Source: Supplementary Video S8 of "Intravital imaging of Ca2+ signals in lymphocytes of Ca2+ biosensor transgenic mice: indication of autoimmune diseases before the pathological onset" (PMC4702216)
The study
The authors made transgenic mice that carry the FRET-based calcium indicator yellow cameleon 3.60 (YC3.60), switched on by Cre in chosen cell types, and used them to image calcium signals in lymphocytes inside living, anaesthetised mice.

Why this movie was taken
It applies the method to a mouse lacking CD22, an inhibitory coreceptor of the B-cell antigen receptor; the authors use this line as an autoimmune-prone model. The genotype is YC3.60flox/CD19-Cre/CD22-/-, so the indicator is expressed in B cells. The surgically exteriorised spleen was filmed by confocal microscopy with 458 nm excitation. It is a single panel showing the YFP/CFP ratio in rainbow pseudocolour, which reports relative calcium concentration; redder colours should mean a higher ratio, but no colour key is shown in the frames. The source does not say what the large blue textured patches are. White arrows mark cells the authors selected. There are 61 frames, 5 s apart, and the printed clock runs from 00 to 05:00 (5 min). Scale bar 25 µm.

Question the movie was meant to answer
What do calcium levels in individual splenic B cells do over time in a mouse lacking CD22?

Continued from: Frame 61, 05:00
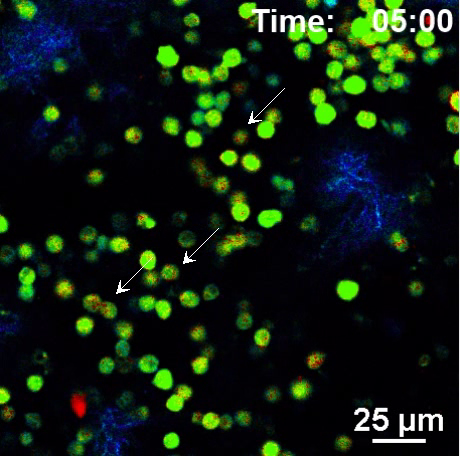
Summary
These splenic B cells carry YC3.60, whose YFP/CFP ratio rises when cytosolic calcium drives calmodulin onto its partner peptide. In B cells generally, receptor-driven IP3 releases ER calcium, store-operated channels can prolong the rise, and PMCA and SERCA clear it; CD22 normally restrains this through SHP-1 and, separately, by coupling through Grb2 to PMCA [PMC5302901].

Most B cells stayed at an intermediate ratio, while a minority fired separately. The right cell of the middle arrowed pair rose at 01:10, 01:50, 02:40, 03:20 and 04:00, with no later rise seen. The right cell of the lower pair gave a short pulse at 01:10, stayed raised with two peaks from 01:20 to about 02:00, rose again between 02:10 and 02:20 and at 02:35–02:40, then fell quiet. The uppermost arrowed cell rose more slowly and for longer (00–15 s, 00:55–01:20, 02:00–02:10, 03:20–03:45, 04:05–04:50), with in-focus falls between, although focus shifts blurred some edges. Two unmarked cells also repeated: one near the bottom fired at least nine times between 00:55 and 04:55, and one in the upper cluster pulsed at 25 s, 02:20, 03:25, 04:25 and, partly, 04:50. Other cells gave one or two pulses, mostly under 10 s. Firing cells left touching neighbours largely unchanged, and no wave spread.

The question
In this CD22-deficient spleen, calcium in individual B cells is heterogeneous and intermittent: most cells change little, some pulse once or twice, and a few pulse repeatedly, usually recovering within 5–20 s and occasionally staying raised for about 40 s. Roughly 10–15 of about 90 traceable cells showed a clear rise in 5 min. The movie answers the descriptive question partly. The clearest evidence is the middle cell's rises and recoveries (01:10–01:20, 01:50–01:55, 02:40–02:45, 03:20–03:30, 04:00–04:10), the lower cell's changes from 01:10 to 02:45 and the bottom cell's repeats.

Sampling every 5 s may miss short pulses, while tissue motion and probable saturation of the brightest cells limit duration and amplitude. The paper's ionomycin movie (S1) supports reading a redder ratio as higher calcium. The movie cannot show that CD22 loss causes the activity. In the paper's movie of a spleen without the CD22 deletion (S6), single B cells also rise for about 10 s, but by the same criterion only 3 of 77 cells did so; display scale, focus and sampling differ and each is one field, so this is suggestive only. The trigger is not revealed.

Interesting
The middle cell's five rises began 40–50 s apart, then stopped, while the bottom cell fired in irregular bursts 10–65 s apart. The first could be a store release and refilling cycle that lost its IP3 drive. I am confident of the repeats but not of the rhythm. Longer, faster imaging with Syk or store-operated channel inhibitors would test it.

Touching B cells behaved differently: one fired repeatedly while its partner stayed mixed. They may differ in antigen specificity, receptor level or maturation state. I am confident of the difference, not its cause. Photoactivating the imaged cells, then sorting and sequencing their receptors, could test this.

Nearly all tracked B cells moved less than 2 µm between 00 and 05:00 (median about 0.5 µm), although follicular B cells in lymph nodes usually migrate several micrometres per minute. B cells were mostly near-stationary in the OVA-immunised spleen movie without the deletion (S7) too, so CD22 loss need not be the reason. They could be adhesion-arrested, in a less motile compartment such as superficial red pulp, or slowed by poor perfusion or cooling. The low motility is fairly certain; the cause is a guess. Labelling vessels and splenic zones, monitoring flow and temperature, and tracking CD22-sufficient cells alongside would separate these.

